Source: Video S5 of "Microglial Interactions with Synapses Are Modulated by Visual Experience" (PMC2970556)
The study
The authors use electron microscopy and two-photon imaging through a thinned skull in living, anaesthetised juvenile mice to examine microglia, the brain's immune cells, and their relations with synapses, in mice with normal light, mice kept in darkness, and mice returned to light.

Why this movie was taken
It is the darkness example in a set of three, beside a normal-light movie and a return-to-light movie. The CX3CR1-GFP/Thy1-YFP mouse was kept in complete darkness for about 8–10 days, starting at P20–P22, before imaging. Layers I/II of primary visual cortex are filmed. Microglia (GFP) are shown in yellow and labelled layer V neurons (YFP) in green. It is a single panel at one depth, about 50 µm below the brain surface, with an image every 5 min; the printed clock runs from 0 to 25 min (the caption says 30 min). No scale bar is shown.

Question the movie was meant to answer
What do microglia and their processes look like in a mouse kept in darkness, and how much, if at all, do the processes change over time?

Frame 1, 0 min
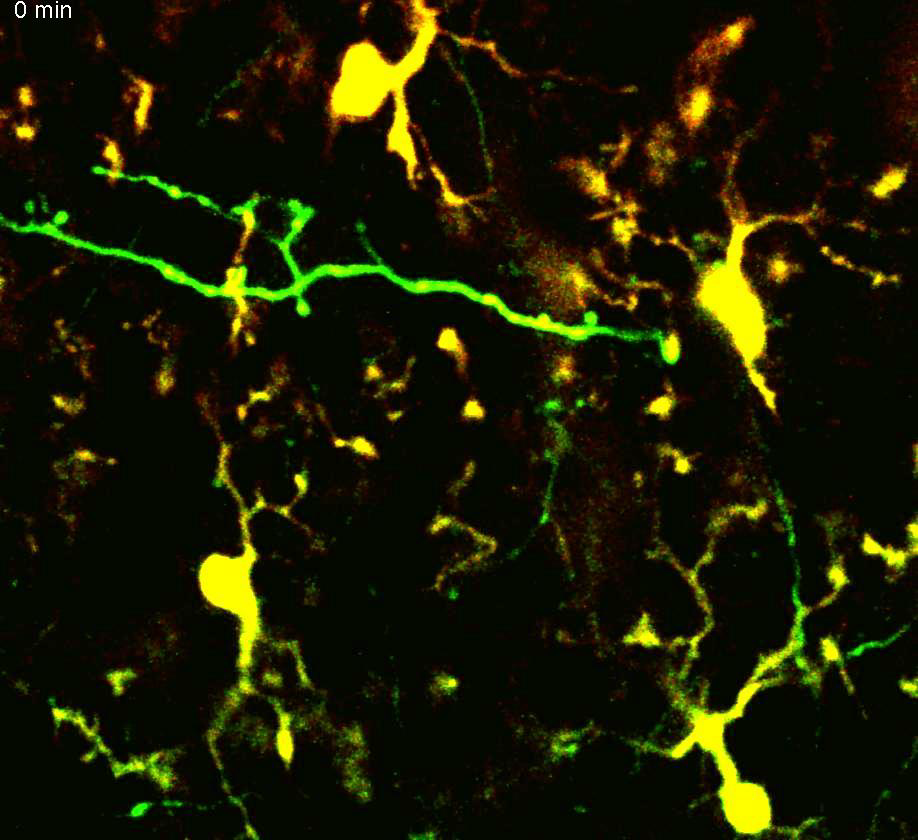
Microglia, the brain's resident immune cells, share the upper layers of visual cortex here with dendrites and axons of layer V neurons. In other two-photon studies of intact cortex, microglial cell bodies stay nearly still while their fine processes extend and retract over minutes, sampling the tissue and briefly touching synapses [PMC4717304]; in brain slices this surveillance depends on branched-actin assembly [PMC12993954]. This mouse has spent over a week in darkness, depriving its visual cortex of light-driven input during a plastic age, so the film probes what surveillance looks like without that drive.

At the start, the microglia are ramified rather than rounded up: four GFP-bright cell bodies stand well apart, each sending out a few stout trunks that divide into thinner, crooked branches. Several branches carry swellings or thickened ends, but darkness can't be credited for these without the normal-light comparison. The many isolated GFP fragments are probably branches crossing this single plane.

A YFP-labelled dendrite, probably from an apical tuft, bears small-headed spines, the sites of most excitatory input. A microglial process crosses it near a branch point, and GFP signal probably also lies at its far end beside a cell body. These are possible contacts only: light microscopy can't resolve membrane apposition, and the brightest YFP shaft alone also reads as mixed signal. Motility can't be judged yet.

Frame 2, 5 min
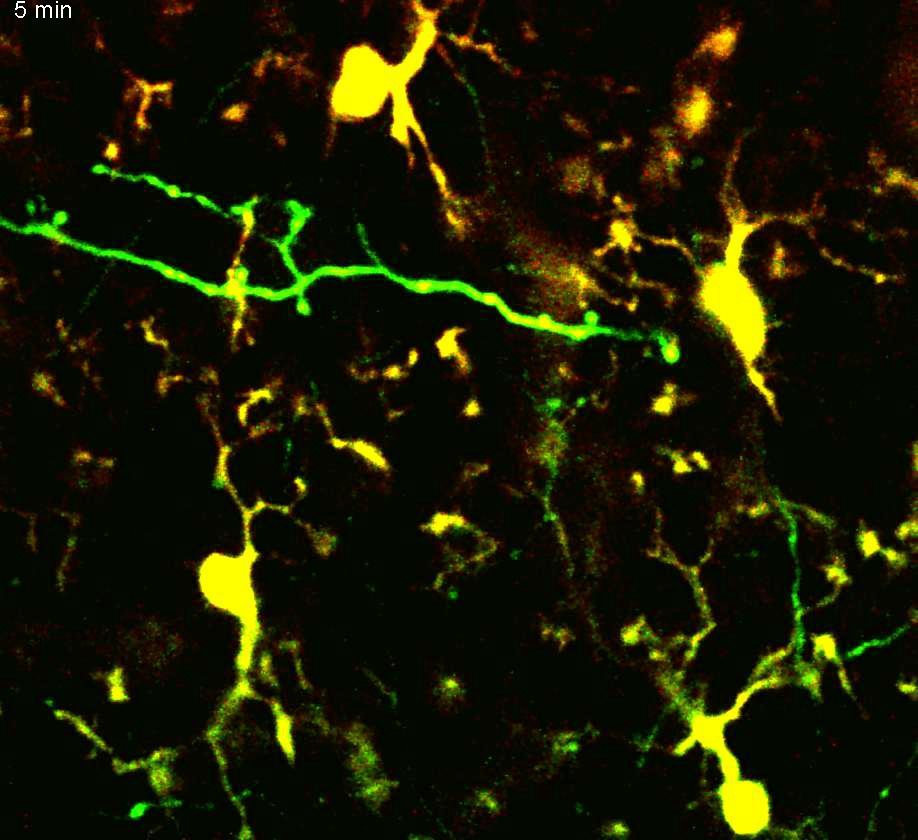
The microglia keep surveying despite the darkness: within five minutes their fine branches have been remodelled while cell bodies and main trunks hold their places. In the uppermost cell, a swollen process below the soma shortens to a stub, while the branch beside it thickens, drops its side twigs and carries its tip nearer the dendrite. A branch of the cell near the dendrite's end gathers into a compact knob with short projections, and in the lowest cell one swollen prong thins and loses most of its end. The lower-left cell does both at once, one tip shrinking as its neighbour gains a swelling. Local actin assembly and disassembly probably drives this. Some tips may simply have left the plane, but the steady dendrite and somata argue against wholesale drift.

The dendrite and most spines barely change, so the microglia are the more dynamic partner here. GFP overlap at the dendrite's far end shrinks to less than half its area, perhaps a contact partly withdrawing, while the process crossing near the branch point stays.

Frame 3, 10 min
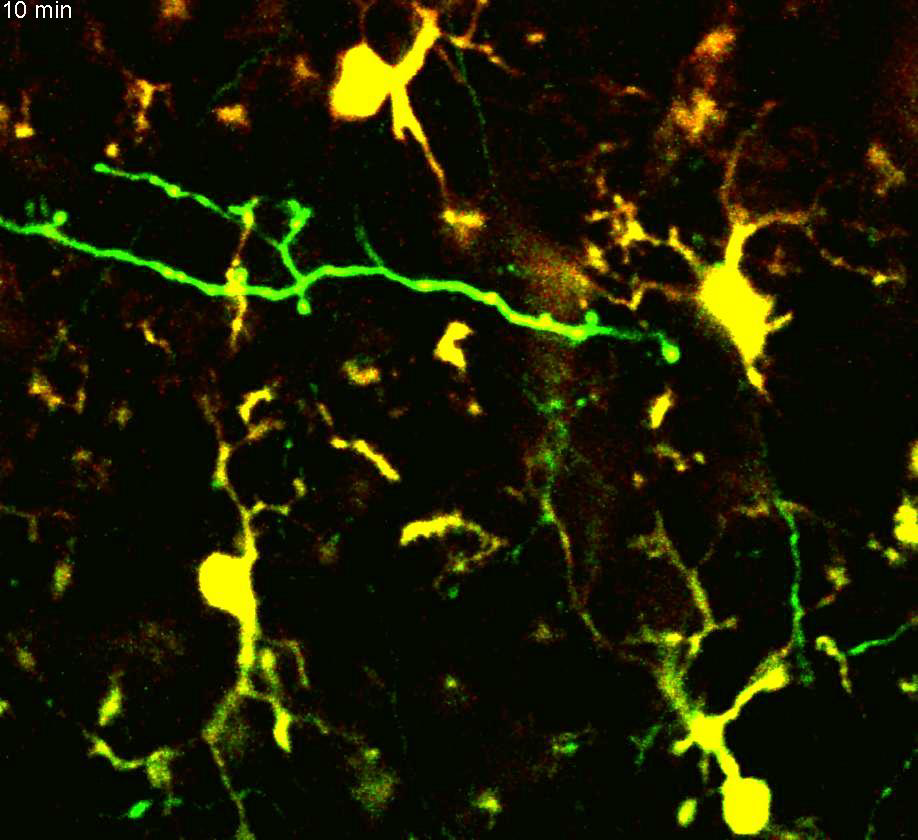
The microglia keep remodelling in both directions, gaining and losing branches within single cells, as expected of surveillance rather than general withdrawal or a shared advance on one target. In the cell near the dendrite's end, the compact knob opens into a spray of short twigs and a new stub leaves the soma, while the tail on its lower side shortens. The lowest cell pulls its thick branch back to a blunt, swollen end beside a YFP-labelled neurite and loses a bulbous tip, yet a fresh bulb appears just off its soma, where only a faint twig lay. The lower-left cell withdraws the end of its long lower branch by nearly one cell-body width. Between these two cells, a process whose soma is out of plane thickens strongly and advances by about half that width. Actin assembly at some tips and loss at others would explain this; entry into the plane could add to the gains.

The dendrite and its main spines hold still, and the process crossing near the branch point persists through all three images, perhaps a longer-lasting contact. At the far end, GFP overlap falls further, to about what bright YFP alone gives, so any contact there has probably ended.

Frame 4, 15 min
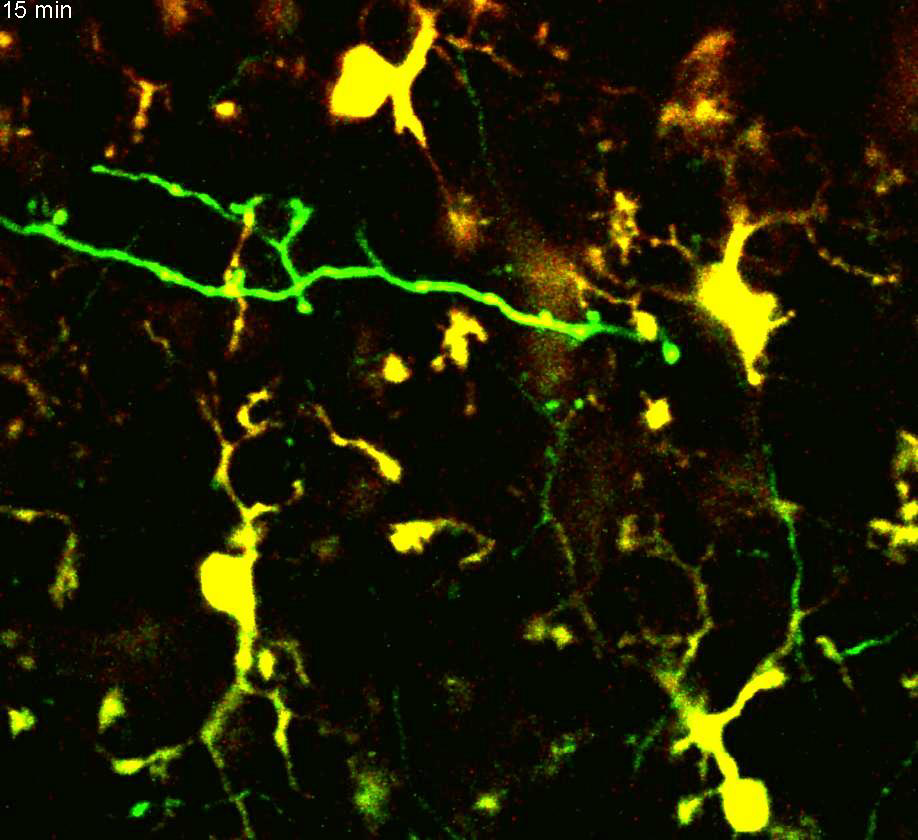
A microglial process has engaged the dendrite in this interval: the cell near the dendrite's far end now places a large bulbous ending over the thin stretch between the last spine and the terminal swelling, where only a faint GFP speck lay five minutes ago. The bulb hangs from the kink of a branch that already ran beside this stretch, so it probably swelled from that branch through local actin assembly, though entry from just above or below this plane is possible. The dendrite beneath stays in place, and overlap shows neither a synapse touched nor material engulfed.

Surveillance remains local. The same cell loses much of its ascending branch and condenses its spray of twigs, while the lowest cell's blunt branch puts out a thin extension along the YFP neurite and the bulb beside its soma gains a clear stalk. The lower-left cell's lower branch shortens again and rounds up into a bulbous end. The uppermost cell's descending branch thins further and its tip fades. The process crossing near the branch point persists, so brief and longer-lasting associations seem to coexist on one dendrite.

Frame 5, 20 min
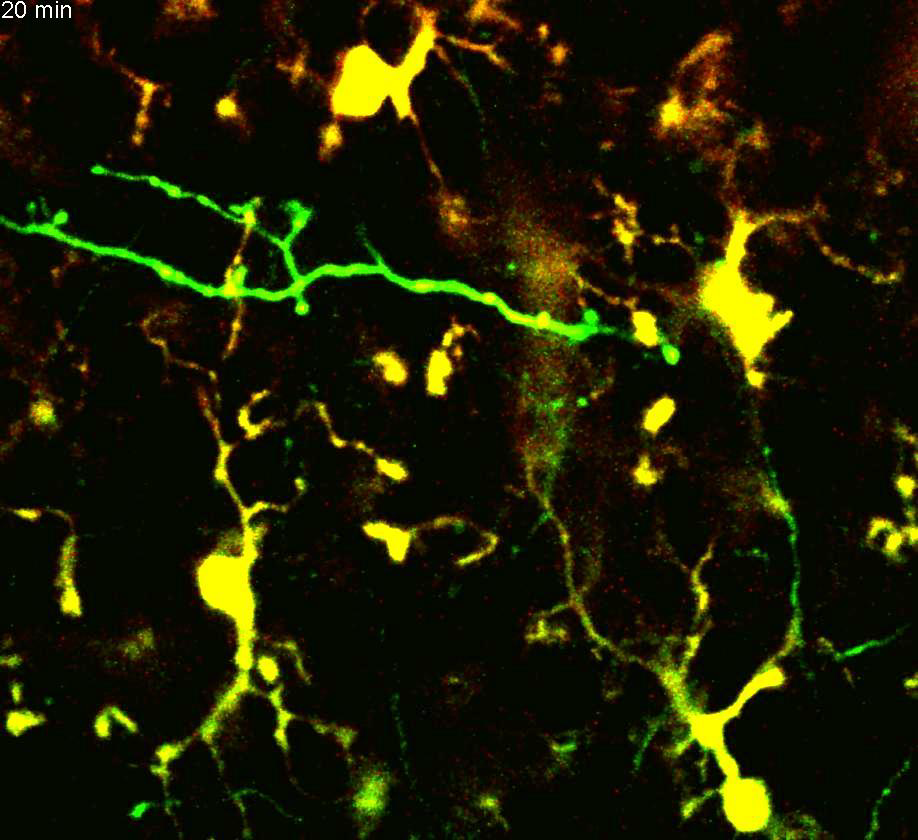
The microglial contact made in the last interval is holding and growing: the bulb still sits on the thin end of the dendrite with its fine branch attached, and its in-plane area rises by roughly half. It has therefore outlasted one five-minute step, while the dendrite's own shaft and spines stay put. What the bulb is doing there remains unknown.

Elsewhere, the microglia keep trading branches. The lower-left cell draws its bulb-ended lower branch back by nearly another cell-body width, to a knob with fine twigs, extends a side twig from the neighbouring branch and shows a long, curved process at its upper end, probably through opposed local actin assembly and loss. The process between it and the lowest cell pushes its thick, now forked end farther forward. The uppermost cell shortens its thick descending stub, but a knob appears beneath its soma. The lowest cell's soma-side bulb shrinks, and it loses the far part of one ascending branch as another becomes continuous toward the dendrite; a neighbouring YFP neurite fades there and diffuse GFP rises, so a slight focal change may contribute. Somata stay anchored, consistent with continuing surveillance in darkness.

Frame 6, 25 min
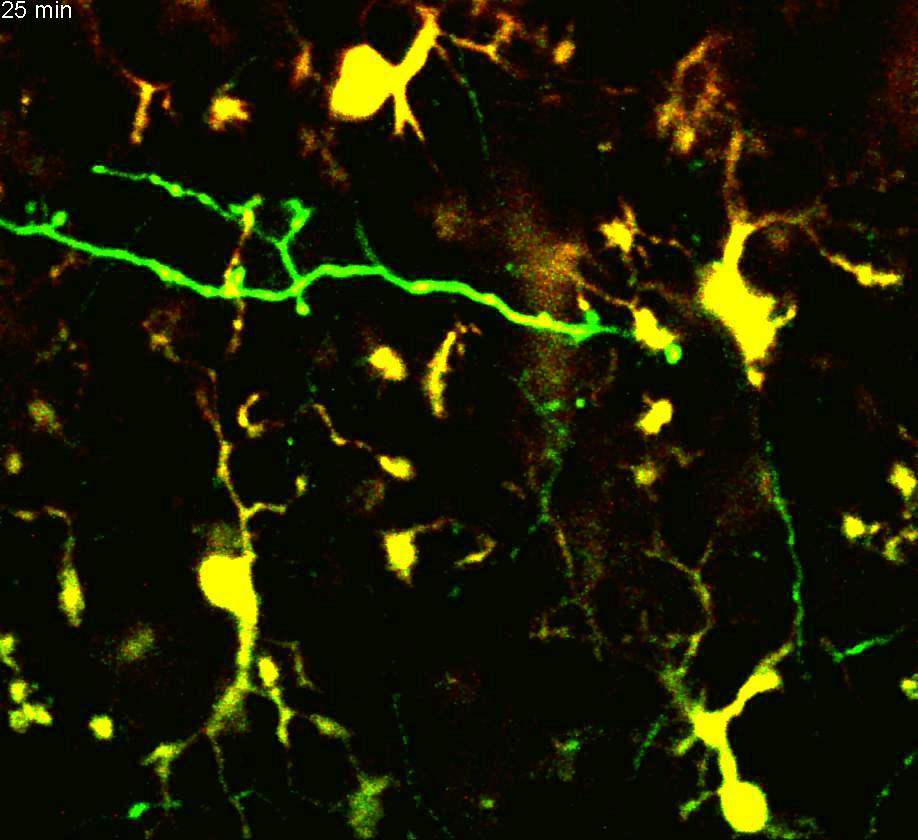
The microglial contact at the dendrite's far end keeps expanding: the bulb grows by nearly half again and lengthens along the thin shaft until it abuts the terminal swelling. It has been there for three images, so about 10 minutes at least, beyond the roughly 4-minute mean for spine contacts in adult somatosensory cortex, where durations vary widely [PMC9586953]. Nearby, a twig tip that has sat just off the last spine since the start brightens and enlarges until it meets the spine head, putting a synaptic site within reach. It shares a base with the bulb's branch. Both spine and swelling remain, so nothing shows engulfment or loss.

The same cell thickens its outer side branch, rebuilds its ascending branch and gathers its twigs into a compact star, probably by redistributing cytoplasm and actin locally. The uppermost cell forks its descending stub and loses the knob beneath its soma, and the process between the lower-left and lowest cells draws back and rounds up. The lowest cell's long branch toward the dendrite fades and breaks up as diffuse GFP there also drops, so some of that may be focus.

Across 25 minutes, the microglia have stayed motile in darkness; whether darkness alters that motility needs measured comparison with normal-light animals.

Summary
Microglia survey this dark-reared cortex by keeping cell bodies and main trunks anchored while rebuilding fine branches, probably through local actin assembly and loss. Between 0 and 5 min the uppermost cell shortened a swollen process and advanced the branch beside it, and the lower-left cell shrank one tip while a neighbouring tip swelled. From 5 to 20 min the lower-left cell drew in its long lower branch by more than two cell-body widths, while a nearby process with its soma out of plane thickened and advanced about one and a half widths, then drew back by 25 min. At 10 min the cell near the dendrite's far end opened a knob into twigs and put out a somatic stub. By 15 min a bulbous microglial ending lay over the thin end of the YFP dendrite; its area about doubled by 25 min as it lengthened to the terminal swelling. Another process crossed near the dendrite's branch point throughout. The lowest cell's long branch toward the dendrite became continuous at 20 min and broke up at 25 min, perhaps partly through focus. The dendrite and its main spines stayed in place, with no visible engulfment or loss. Brief and lasting associations therefore coexisted, but light microscopy cannot prove contact.

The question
In this mouse, microglia are ramified, with crooked branches and many swollen or bulbous endings, and their processes change clearly at every five-minute step while somata and trunks stay anchored. Roughly 10–20% of bright microglial area is newly occupied and 10–15% given up per step, against about 3–6% for the YFP neurites. These fractions are not process speeds, because one plane cannot always separate growth from entry into focus. The normal-light example also shows ramified, motile microglia with bulbous endings, so neither feature is peculiar to darkness. One example per condition, at different magnification and focus, cannot rank motility or contact. In other work, closing one eye for days reduced microglial process motility in mouse visual cortex [PMC4786684], so a reduction in darkness is plausible, but this movie alone cannot show it.

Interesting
1. The dendrite's tip may be revisited: GFP overlapped its terminal swelling at 0 min, weakened at 5 min and was near the bare-YFP level by 10 min, then a bulb covered the adjacent shaft from 15 min. This could mean repeated sampling of one site, or chance in a crowded field. Confidence is low. Fast image stacks compared with randomised positions, then electron microscopy of the same dendrite, would test it.

2. Some branches thicken or thin along a lasting path. The outer side branch of the cell near the dendrite's end keeps its route from 0 to 25 min, then swells; a faint twig beside the lowest soma swells into a bulb at 10–15 min and thins again by 25 min. Cytoplasm may move along a stable core. Confidence is moderate for the shared path, low for the mechanism. Cytoskeletal reporters imaged with a volume marker could test this.

3. Branches of the lower-left cell curve around a round unlabelled space, clearest at 15 min. It could be a neuronal soma that guides or receives microglial processes. Confidence is low. Labelling nuclei or neuronal somata would identify it.

